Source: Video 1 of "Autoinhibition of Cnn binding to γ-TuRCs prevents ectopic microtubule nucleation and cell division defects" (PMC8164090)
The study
The authors work on Centrosomin (Cnn), a Drosophila protein that tethers γ-tubulin ring complexes, which nucleate microtubules. They ask how the N-terminal region of different Cnn isoforms affects this tethering. Their assay is to inject mRNA encoding a modified Cnn into unfertilized Drosophila eggs. Phosphomimetic mutations in its PReM domain make the translated protein assemble into artificial, centrosome-like scaffolds throughout the cytosol.

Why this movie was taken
It is part of the comparison of scaffold types. Here the scaffolds are "Cnn-T" scaffolds: the extreme N-terminal region of the centrosomal isoform is replaced with that of the testes-specific isoform. Green is GFP-tagged Cnn (scaffolds); magenta is Jupiter-mCherry, a microtubule-binding protein; overlap looks white. Single merged panel, live confocal imaging, begun about 1.5–2 h after injection. Methods give 1 frame per 30 s for such movies; no clock is printed, and the file repeats frames (about 13 distinct). Scale bar 10 µm.

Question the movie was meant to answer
How are microtubules arranged relative to the Cnn-T scaffolds, and how do scaffolds and microtubules behave over time?

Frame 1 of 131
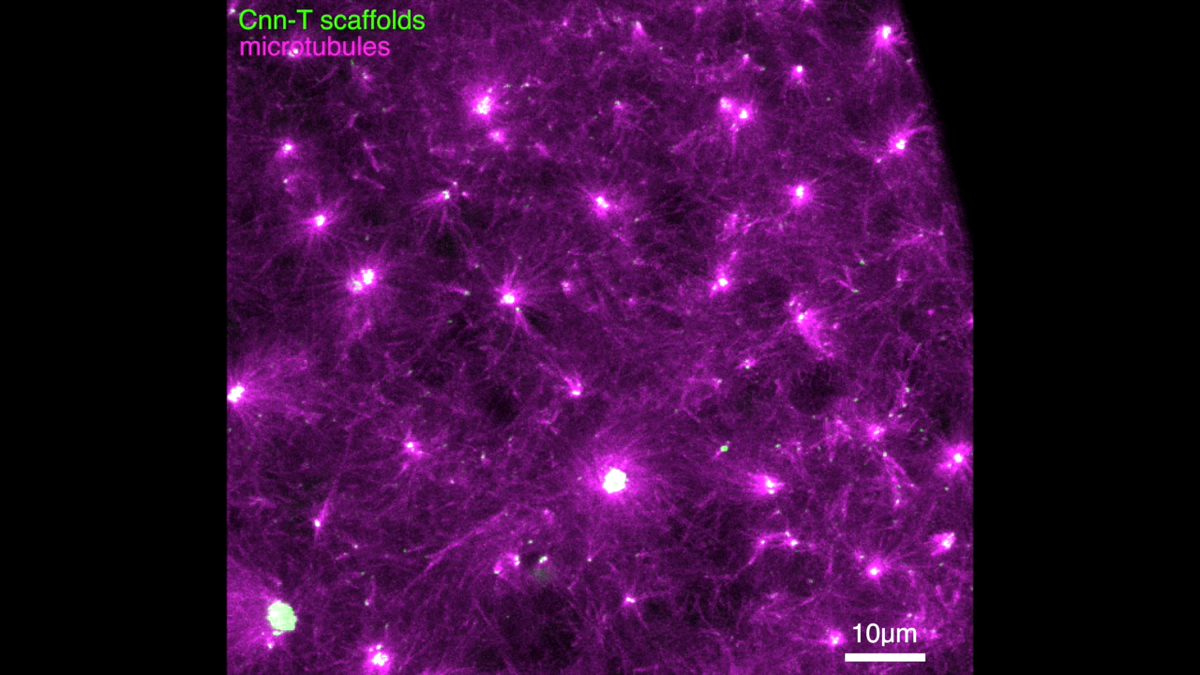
An unfertilized Drosophila egg receives no sperm centrioles and so has no true centrosomes, which makes its cytosol a clean place to ask what Cnn alone can organise. At a normal centrosome, Cnn is phosphorylated in its PReM domain and assembles into a scaffold that tethers γ-tubulin ring complexes, templates from which microtubules grow with their plus ends outward. Here the phosphomimetic mutations bypass the need for that local phosphorylation, and the testis-type N-terminus tests how this region affects tethering; γ-tubulin itself is not imaged, so nucleation must be inferred from the microtubules that Jupiter decorates.

The egg has already translated and assembled Cnn-T into many separate scaffolds, from specks to clumps several micrometres wide. Most of the larger ones sit at the focus of an aster: the big scaffold near the centre has Jupiter densest at its surface, thinning into radial fibres, as expected if microtubules grow from or are anchored there. Activity is uneven, however. Some asters are lopsided, a small scaffold to the right of the big one has almost no microtubules, and many specks lack asters. A mesh of microtubules also fills the cytosol between scaffolds, perhaps released from them or nucleated independently. One frame cannot show growth, movement or turnover.

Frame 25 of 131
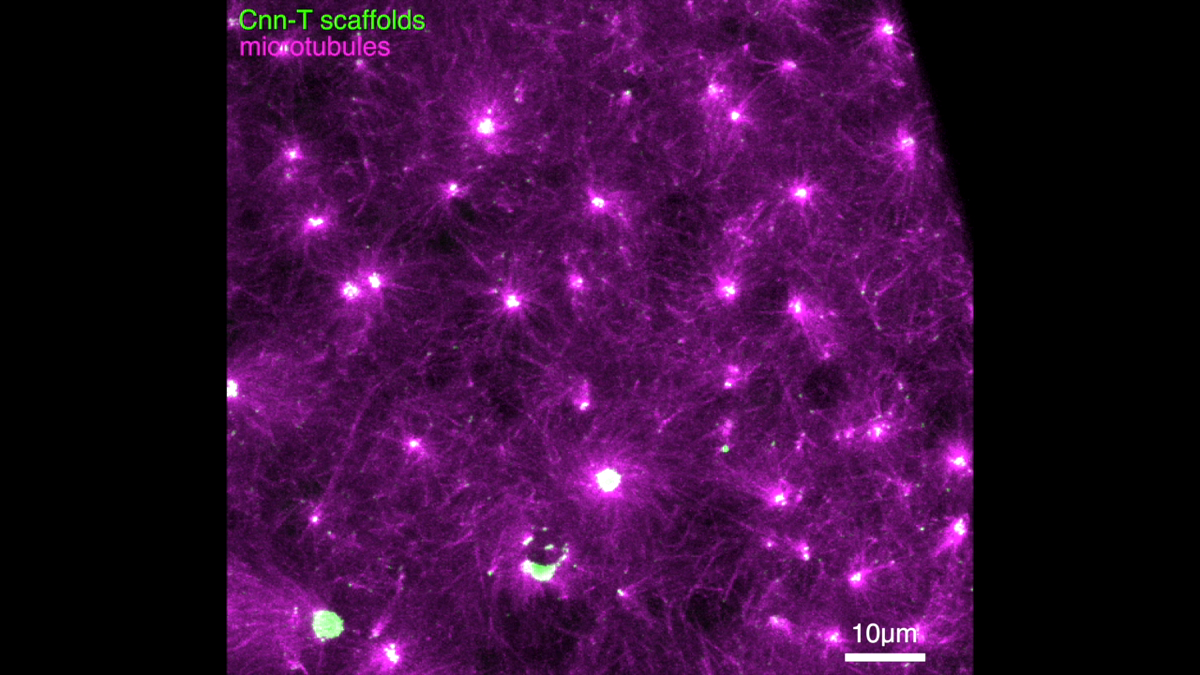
Cnn-T scaffolds are moving through the cytosol as well as organising it, and over roughly a minute the forces on them look unequal. The large scaffold near the lower left travels about 6 µm, away from the dense plume of microtubules on its opposite flank. Microtubules pushing from that side could drive it, though motor pulling or cytoplasmic flow is possible. The big central scaffold, with its near-symmetric aster, shifts only about 0.9 µm, as expected if its forces nearly balance. The almost bare scaffold, some 15 µm from it, stays put.

Aster-bearing neighbours are already approaching one another. Two at the right edge close from about 10.9 to 8.4 µm, and near the top a large aster moves almost 3 µm into a small one. In contrast, a two-lobed scaffold left of centre separates into two, each keeping its own microtubules; whether one body split or two neighbours parted is unclear.

Most asters persist while individual fibres rearrange, consistent with dynamic microtubules on longer-lived scaffolds. The crescent-shaped scaffold around a microtubule-poor pocket, perhaps a yolk or lipid body, probably rose into focus rather than assembling, since its haze was already visible.

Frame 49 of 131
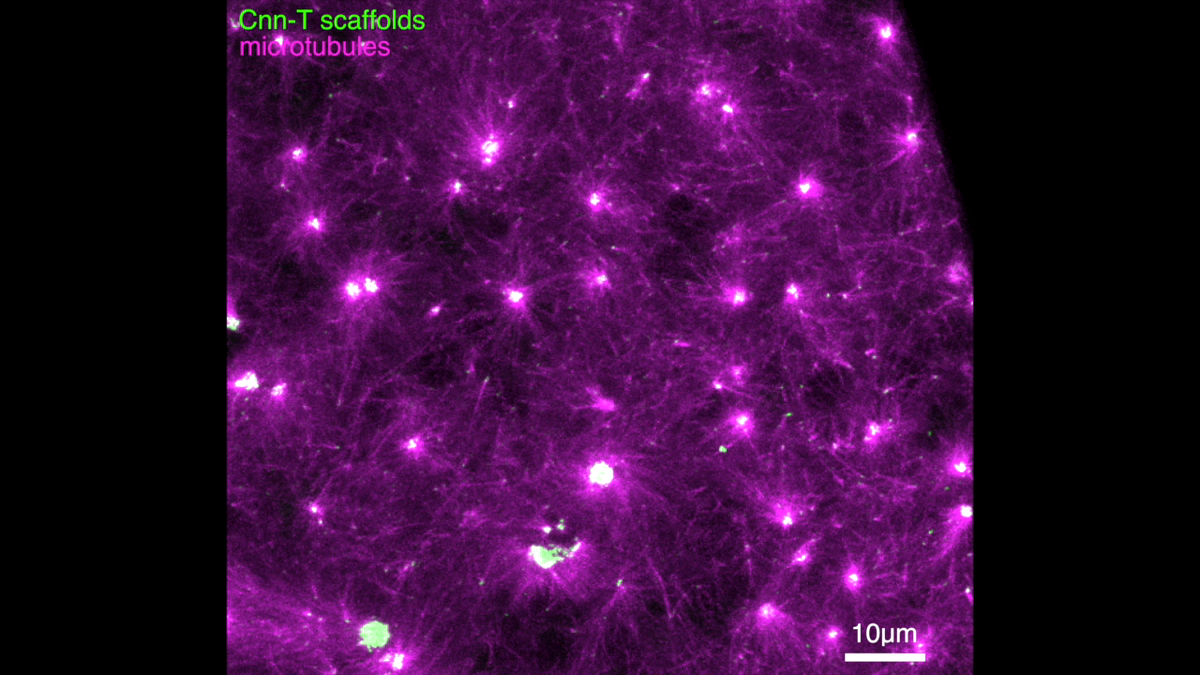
The large lower-left scaffold is still being driven the same way, another 6 µm or so in about a minute, with its microtubule plume trailing behind. Such steady motion fits sustained pushing from the plume, although pulling or flow remains possible. It now nearly touches a small aster that has shifted only about 1 µm, so any flow carrying it must be very local.

Neighbouring asters keep converging. The right-edge pair closes from about 8.4 to 5.7 µm, the lower partner trailing a comet of fibres on the side away from its neighbour. At the lower right, an aster moves 2.8 µm toward an almost stationary one, narrowing their gap from about 8 to 5.4 µm. The two separated lobes left of centre also draw back together, from about 3.3 to 2.3 µm, so their parting was not a lasting split.

Near the almost bare scaffold, a faint Jupiter patch becomes a compact aster around a Cnn-T body, by growth or by rising into focus. The bare one gains only a stray fibre about 4 µm away, so tubulin shortage is an unlikely reason; it may hold few active γ-tubulin complexes.

The crescent shifts almost 2 µm toward the central scaffold as its arc flattens, and microtubules become denser along its outer side, suggesting a deformable scaffold.

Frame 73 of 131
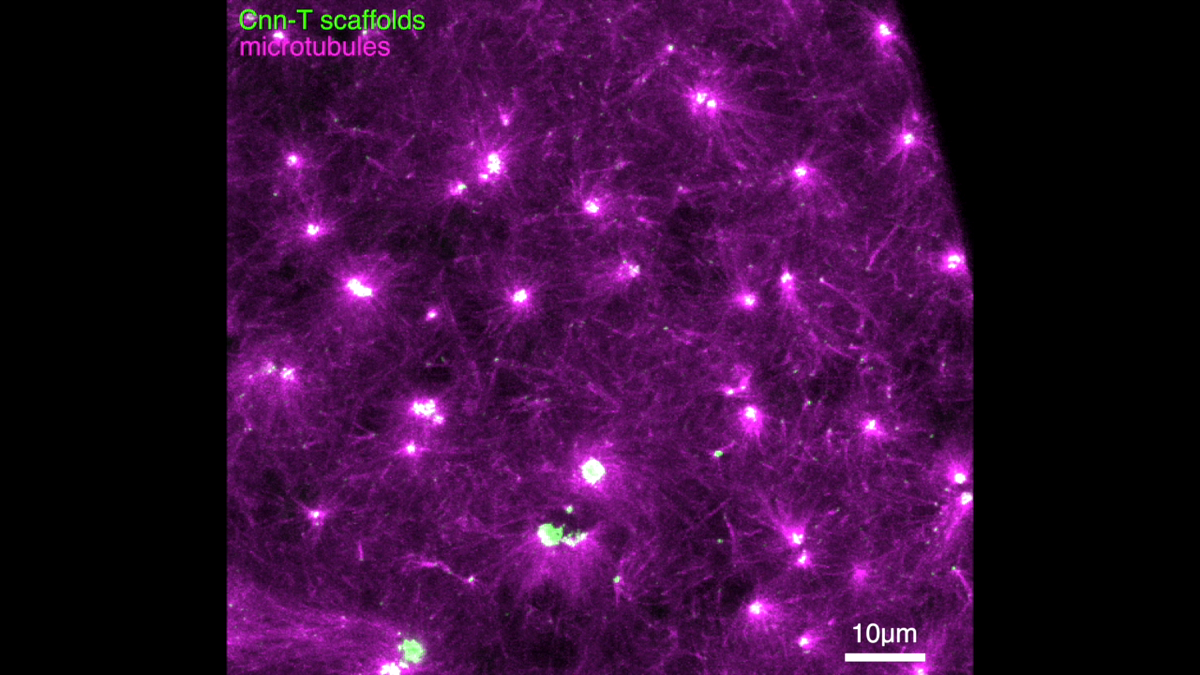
Cnn-T asters continue to converge over this minute. The right-edge pair closes from about 5.7 to 2.7 µm and the lower-right pair from 5.4 to 2.8 µm; near the top, another falls from about 3.6 to 1.5 µm. The two lobes left of centre now form one continuous body with a shared aster, though fusion and tight contact cannot be told apart here. Motors sliding or pulling on shared microtubules may draw such pairs in, or outward-facing microtubules may push them together.

Several scaffolds also move away from their densest microtubules. The large lower-left scaffold advances another 5 µm or so ahead of its plume and past its small neighbour, and the crescent shifts about 2.5 µm away from the fan on its outer side. The travelling partner at the lower right does both, moving 2.5 µm away from its fan and toward its neighbour. Growing microtubules pressing on surrounding cytoplasm could do this, but a scaffold pulled from ahead would drag the same kind of tail, so the tail alone does not identify the force.

The bare scaffold remains almost bare. A lobed cluster left of centre, about 4 µm wide, appears within a minute, so it probably drifted into focus rather than assembling.

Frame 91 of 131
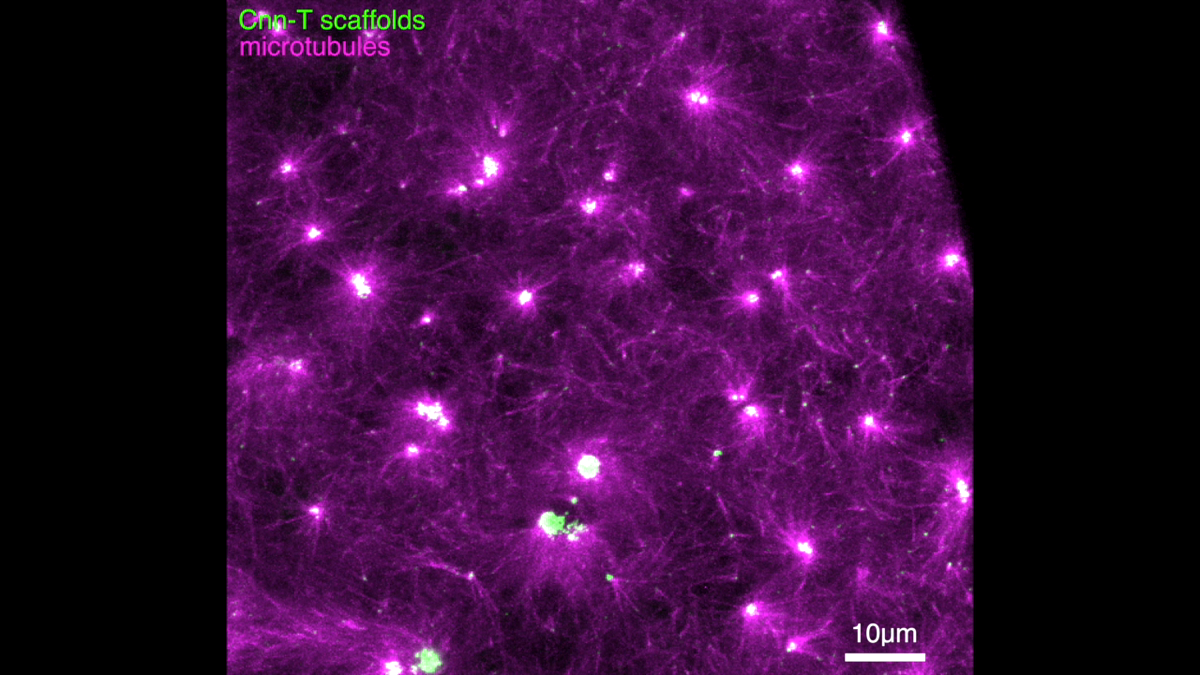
Pairs of microtubule-bearing Cnn-T scaffolds complete their approach within what is probably a single 30 s step. At the lower right, two bodies close from nearly 3 µm to near-contact and their asters merge into one; the right-edge pair goes from about 2.7 to 1 µm. In this last step both partners of each pair move inward around an almost fixed midpoint, which argues against flow carrying one into the other. Minus-end-directed motors sliding overlapping microtubules could pull them in, but outward-facing fibres could also push them together. In Drosophila embryo explants, asters from real centrosomes instead push each other apart, though weakly below about 3 µm (PMC10911390), so repulsion does not dominate here.

The joined lobes left of centre remain one body and turn together by about 35°, so they are probably attached. Such clustering may help build the larger clumps.

The lower-left scaffold advances another 2.5 µm ahead of its plume, at nearly its earlier pace, and the crescent moves a further micrometre or so away from its fan while its arm becomes more compact. The bare scaffold stays put. A second small scaffold, behind the crescent, keeps a sharp Cnn-T signal while its fuzz of microtubules thins, as if it is losing its hold on them.

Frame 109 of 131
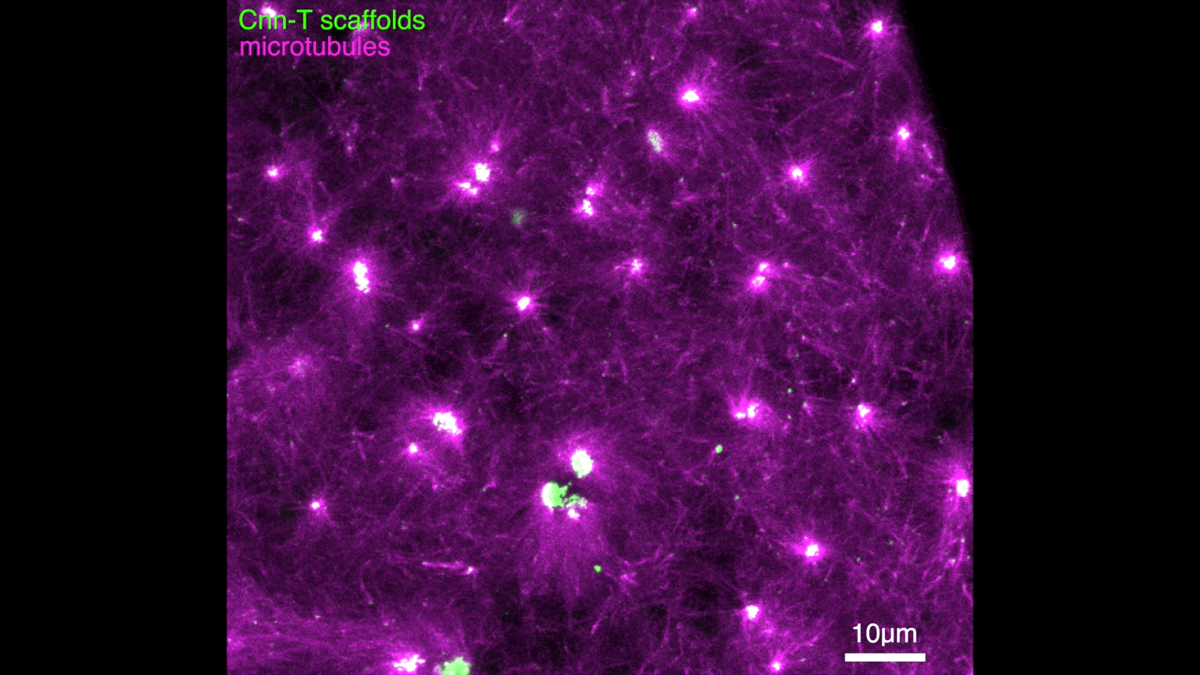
The crescent-shaped scaffold is being driven toward the central one, from about 8 to 5 µm in roughly a minute. The crescent does most of the moving, about 3.5 µm at a steady pace, while the central scaffold shifts about 1 µm. Its fan trails on the far side, which fits pushing. The pocket ahead of it is poor in Jupiter, but central-aster fibres still filled the rest of the gap at first, so motors sliding shared microtubules are not excluded. A Cnn-T speck ahead keeps pace until it touches the central scaffold, suggesting that the crescent carries along its pocket and nearby cytoplasm. The central aster thins markedly on the side facing the crescent, perhaps because the pocket excludes microtubules.

Aster-bearing neighbours keep clustering: two pairs above the centre each close from about 4.5 µm to near 2 µm, and two scaffolds about 5 µm from the bare one come to share an aster.

The bare scaffold again hardly moves, but microtubules are not required for motion: the small scaffold behind the crescent has now lost nearly all its Jupiter, still in focus, yet moves about 1.9 µm with it, probably in local flow.

The lower-left scaffold continues partly out of view, and its small neighbour now follows, so local flow may contribute there. A cluster with little Jupiter near the top probably drifted into focus.

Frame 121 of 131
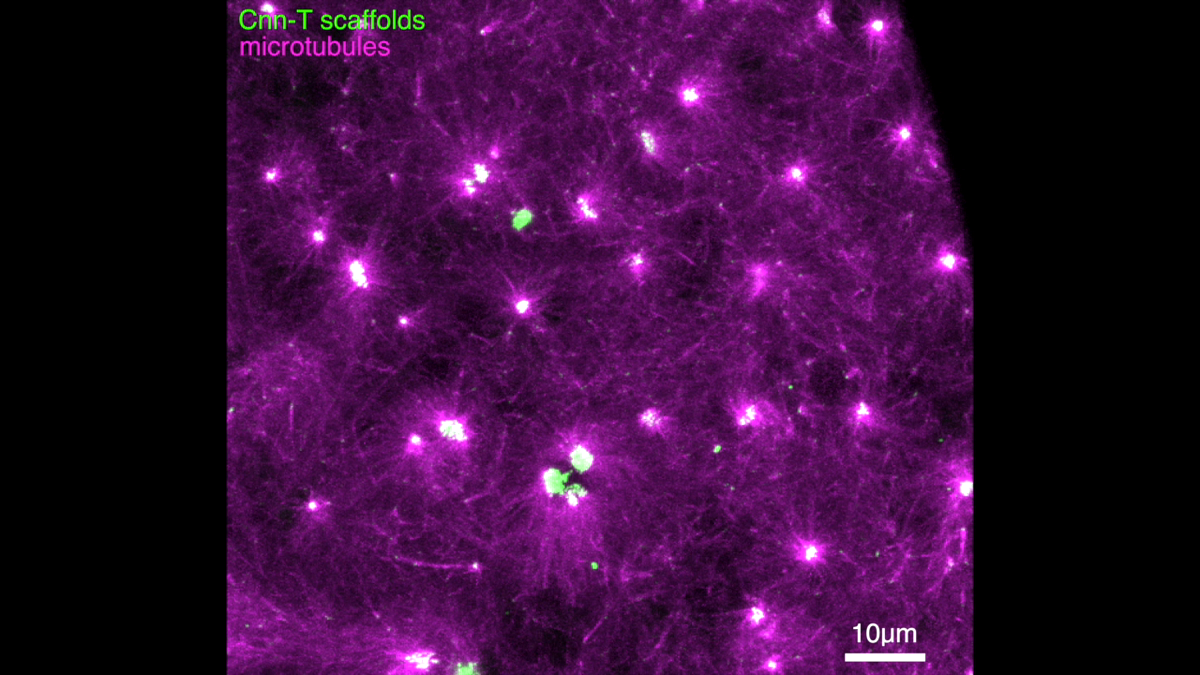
The crescent-shaped scaffold is still being driven toward the central one, almost 2 µm in one step with its fan trailing, and the gap between their centres shrinks from about 5.3 to 4.1 µm. The central scaffold shifts about 0.5 µm the same way, but it has drifted at that pace all along, so there is no sign that the crescent is pushing it.

A large Cnn-T body near the top, previously only a haze, comes into focus almost without Jupiter, while scaffolds a few micrometres away carry asters. It may lack active γ-tubulin complexes, but its aster could lie just out of the focal plane: the crescent also looked poor in Jupiter when it first came into focus. The clumped cluster near the top that lacked much Jupiter a minute ago now has more.

One pair above the centre closes from about 2 µm to contact and shares an aster. The other sinks to a Jupiter haze without Cnn-T signal, most likely leaving focus, so its merger cannot be followed. A further aster appears between the central scaffold and the joined pair near the bare one, probably by focus too.

A small scaffold at the left moves about 1.6 µm away from its most prominent microtubules, again fitting pushing. The lower-left scaffold and its neighbour move together by about 1.5 µm, which strengthens the case for local flow there.

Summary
Cnn-T assembles in an egg without true centrosomes and makes scaffolds that act as microtubule-organising centres. Most larger scaffolds hold a dense Jupiter focus with fibres radiating outward, probably through tethered γ-tubulin complexes, which are not imaged. Times assume 30 s per distinct frame; there are 11, so about 5 min in all. Asters are present from the start, and many persist while their fibres rearrange; scaffolds in focus throughout do not visibly grow except by joining. Neighbouring asters converge from the first minute: one pair closes steadily from about 11 µm to contact in 3.5–4 min, another from 11 to 2 µm by 4.5 min, and several pairs share one aster by 2.5–5 min. The large lower-left scaffold travels about 24 µm ahead of its microtubule plume, 12 µm of it in the first 2 min, then slows as it nears the field edge. The crescent-shaped scaffold moves about 11 µm away from its fan between 1 and 5 min, until it sits about 4 µm from the central scaffold. One small near-bare scaffold hardly moves; another loses its microtubules and keeps drifting. Focus drift explains some appearances and losses.

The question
Partly answered. Microtubules concentrate on most larger Cnn-T scaffolds and radiate from them as asters (frames 1 and 49), often lopsidedly on the largest (frames 49, 73 and 109). A few small scaffolds have almost none. Scaffolds persist; some translocate away from their densest microtubules (frames 1–121), while others converge, cluster and share asters (frames 25–121). The centrosomal isoform's extreme N-terminus inhibits binding to γ-tubulin complexes (PMC10497398), so robust asters fit Cnn-T being free of that inhibition. The movie cannot show that microtubules nucleate at scaffolds rather than being captured there, because neither γ-tubulin nor plus ends are marked. It cannot say how Cnn-T compares with other scaffold types, and one focal plane leaves fusion versus contact unresolved.

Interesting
1. Some large scaffolds carry one-sided microtubule arrays and move away from them. Among scaffolds that could be followed, roughly two thirds of the clear shifts point away from the brighter side. This may be symmetry breaking followed by pushing, which dominates for asters in Drosophila explants (PMC10911390), but a scaffold pulled or carried by flow would also trail its fibres. A one-sided plume is not sufficient: in the study's Video 4, a giant Cnn-T scaffold turns, drags its fibres and shifts toward the side its plume first occupied. Cutting the plume with a laser and tracking inert beads would separate these.

2. Small, nearly bare scaffolds sit within micrometres of active ones, so local tubulin supply seems not to decide. One starts with microtubules and loses them while in focus (frames 73–109), so activity can change. They may lose active γ-tubulin complexes or have blocked binding sites; that is a guess. The large bare body in frame 121 is seen in focus only once and may have an aster out of plane. Co-imaging γ-tubulin, z-stacks and regrowth after cold treatment would test this.

3. Aster-bearing neighbours coalesce from up to 11 µm apart, the opposite of the repulsion between centrosomal asters in explants (PMC10911390). Microtubules probably drive it, since both partners move inward, but pairs were noticed, not sampled. The still, bare scaffold is weak support, because another moves without an aster. Inhibiting dynein or Ncd would test motor involvement, and bleaching half of a joined body would show whether Cnn-T mixes or the bodies merely touch.

